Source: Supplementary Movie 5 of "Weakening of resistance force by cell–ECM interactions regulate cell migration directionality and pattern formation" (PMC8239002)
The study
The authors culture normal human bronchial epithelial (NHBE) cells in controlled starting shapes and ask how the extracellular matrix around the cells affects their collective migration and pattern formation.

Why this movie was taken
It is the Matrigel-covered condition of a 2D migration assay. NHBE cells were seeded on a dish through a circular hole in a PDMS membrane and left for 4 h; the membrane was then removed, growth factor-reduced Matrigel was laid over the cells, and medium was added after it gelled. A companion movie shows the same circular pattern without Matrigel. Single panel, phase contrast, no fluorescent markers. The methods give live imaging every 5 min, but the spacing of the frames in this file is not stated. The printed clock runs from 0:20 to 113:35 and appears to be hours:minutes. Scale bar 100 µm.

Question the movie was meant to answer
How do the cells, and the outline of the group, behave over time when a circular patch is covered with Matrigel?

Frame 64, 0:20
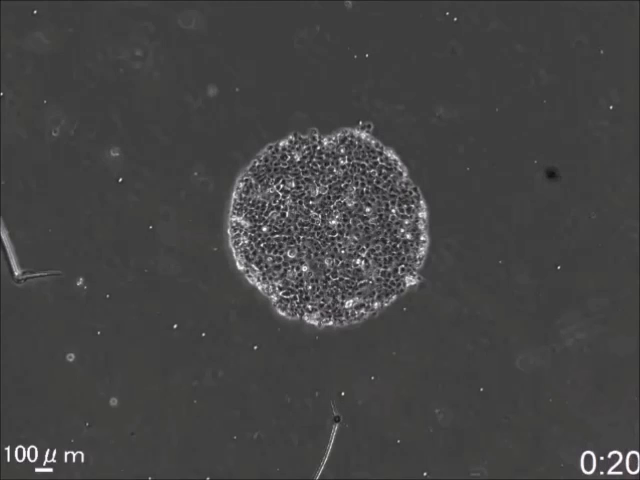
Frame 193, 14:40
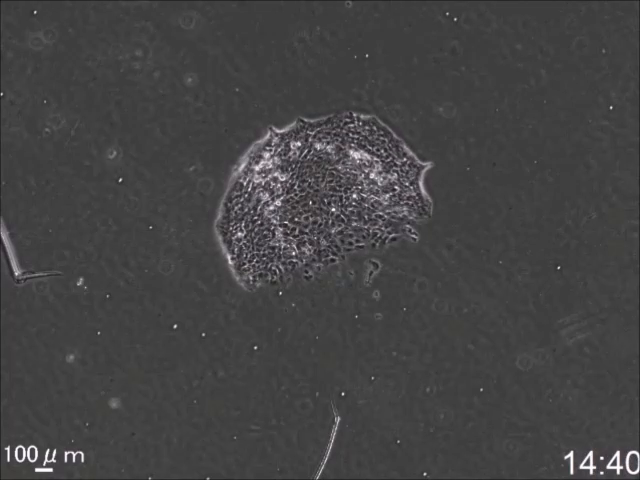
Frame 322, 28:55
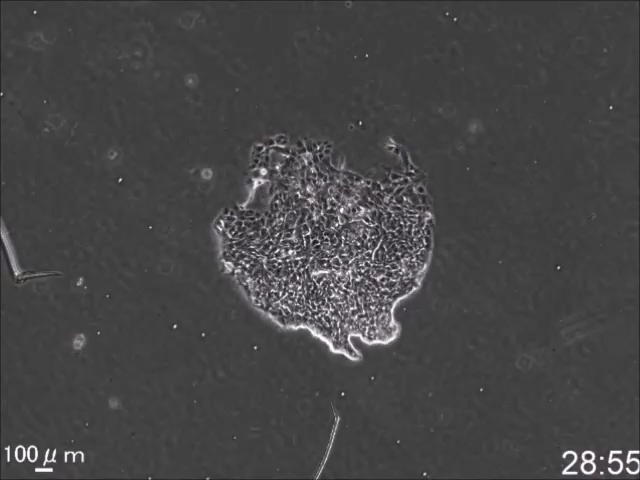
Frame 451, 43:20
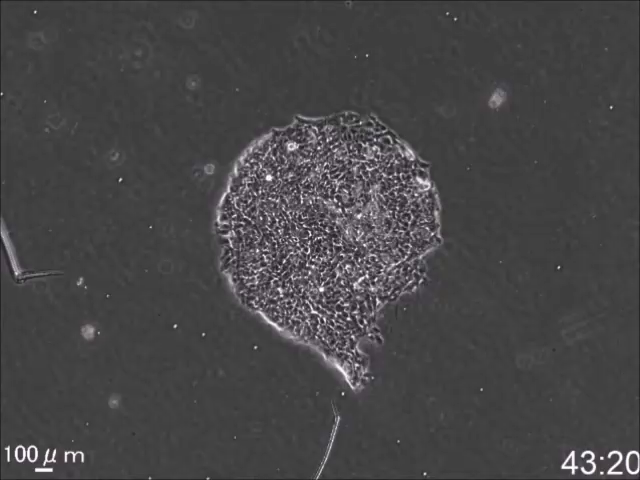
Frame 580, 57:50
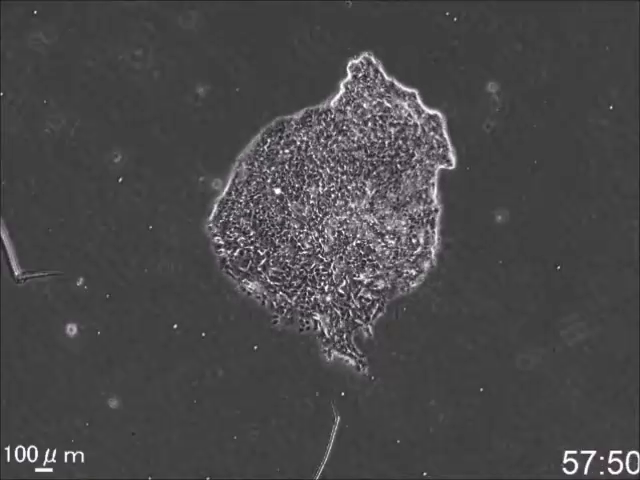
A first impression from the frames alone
Back-and-forth translation of the whole group gives way to lasting rotation, like a linear oscillation turning into a circular mode. Seen: the group drifts up (to about 12 h), down (about 15-31 h) and up again (about 32-45 h). The drift direction then swings to the right while circulation builds, and net drift fades by about 70 h. Inference: these may be one collective polarity oscillator changing mode rather than three unrelated behaviours. Velocity-aligning active particles held by a soft or elastic boundary can in theory switch between oscillating and rotating states. The background does not explain the repeated reversals or the switch.

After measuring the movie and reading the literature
Gel-covered cell sheet sloshes, then circulates
One round sheet of airway cells trapped under gel moved as a whole to one side, back, and forth again over about two days, then circulated in one direction for at least two more days.

This rests on one patch. The switch from back-and-forth to lasting circulation was seen in the only untreated covered circle available and in none of four other gel-covered patches, which differ in shape, cell type or gel treatment. Its cause is untested.

Covered with Matrigel, this circular patch of bronchial cells does not simply stall. The sheet moves as a body largely within its original outline, reverses twice, and ends circulating. I measured this by tracking image texture and checked it against fixed landmarks, which moved under about 1.6 pixels where they could be matched while the sheet centre moved about 50. The reader's observation is real.

The sheet goes up until about 13 h, down until about 32 h and up again until about 50 h. Its drift then swings right and fades by about 69 h. Speed dips at both reversals but does not fall as drift fades. At 18-26 h nearly all cells move the same way with no circulation; from 67 to 110 h net drift is small and circulation near its maximum, clockwise. The rotation is slow, about a sixth of a turn between 51 and 76 h.

Two details change the picture. Circulation is not purely a late mode: it is strong at about 10 h, vanishes in the downward stroke, and coexists with the second upward stroke. And the reversals start differently. The first appears in the upper and upper-middle sheet and its peak travels down toward the vacated area, consistent with the authors' 'pushed back', although onset is not earliest at the extreme edge. The second starts mid-sheet and spreads both ways. With lengthening half-cycles and about one cycle, a single oscillator is not shown.

Reversals recur in three of four other gel-covered patches. The strip swings sideways and then flows along its axis; the triangle and bead-carved patch swing, and the bead patch changes handedness. MDCK cells barely move. The uncovered circle expands with some rightward drift and weak circulation, without reversing in 28 h.

My reading, inferred, is that aligning, persistent cells rebound while space is vacated, and circulate once the disc is full. Early circulation at 10 h and the absence of rotation in other patches count against it, as does chance wandering as a live rival.

The paper describes push-back and meandering, and says its simulation, which has motion-aligned polarity and gel resistance, migrates rotationally in agreement with this movie. Fig. 2e shows only three stills. Confined velocity-aligning sheets that rotate are known in theory; a directly relevant oscillation paper could not be opened. This is a measured new case of a known kind.

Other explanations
1) Chance wandering of a large persistent group in a box, ending in rotation because rotation lasts longest ('meander', the authors' word): about 27%. For: irregular swings in triangle and bead patch; the bead patch changes handedness (+0.58, -0.67, +0.52). Against: very coherent strokes here (polarisation to 0.93) and over 40 h of one-signed circulation.
2) One polarity oscillator changing mode (the reader's idea): about 15%. For: alternating strokes, circulation rising during the second upward stroke; velocity-alignment theory gives rotation with slow radial modes. Against: lengthening half-cycles, about one cycle, differently placed starts of the two reversals, circulation already at 10 h. Needs replicates and a size series; not runnable here.
3) Morphogen-driven chemotaxis, invoked by the authors for the first move to the edge: about 5% as sole cause; no signal measured.
4) Passive elastic return of the gel: about 2%; motion and circulation persist for tens of hours, but gel deformation was not measured.
5) Stage drift, settling or splice: below 1%.

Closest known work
Nearest opened: PMC8239002 (source): push-back and meandering in words, rotation in its simulation; no velocity or circulation measured. Left as new: the timed strokes, the travelling fronts and the handover, in one patch.
PMC4686989 (Soumya et al. 2015, opened at passages): polarity turning toward velocity in a circular confinement gives lasting coherent rotation at any size, with radial modes sustained in larger tissues. Same: rotation alongside slow modes. Differs: radial modes, not whole-group translation under a soft gel. It cites Deforet 2014 (radial movements) and Doxzen 2013 (no coherent rotation within about 48 h above about 200 um); I read these only through this paper.
PMC9943890 (T84 colonies, opened at passages): rotation without imposed confinement; no back-and-forth in those passages.
PMC6697349 (Peyret 2019, sustained oscillations of epithelial sheets): title seen in a reference list, not openable. It may be nearer than anything I read.
PMC13743076 (opened at passages): 'oscillatory' means protrusions through micropores; unrelated.
From memory only: bacterial active solids switching between oscillating translation and rotation; not found by search.

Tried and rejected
Rejected: stage drift and splicing; bare-edge cells leading the first return; fading drift as loss of motility. Not supported: a fixed period; lasting rotation as a general end state under gel.
Limits and contrary measurements: the uncovered circle was not purely radial: it drifted right at up to 21 um/h (polarisation to 0.56) with weak clockwise circulation to 0.37, fading by 28 h; its record is too short to exclude late rotation. MDCK under gel moved at only 2-8 um/h, close to what tracking noise may give, so it is weak evidence of absence. Triangle and strip used cropped regions. One triangle sample at 39.3 h (whole field about 40 um/h one way) looks like a jump and was ignored. Movie 14 was judged by eye only. A first batch run timed out without output and was redone. A complete turn and gel motion were not tested.

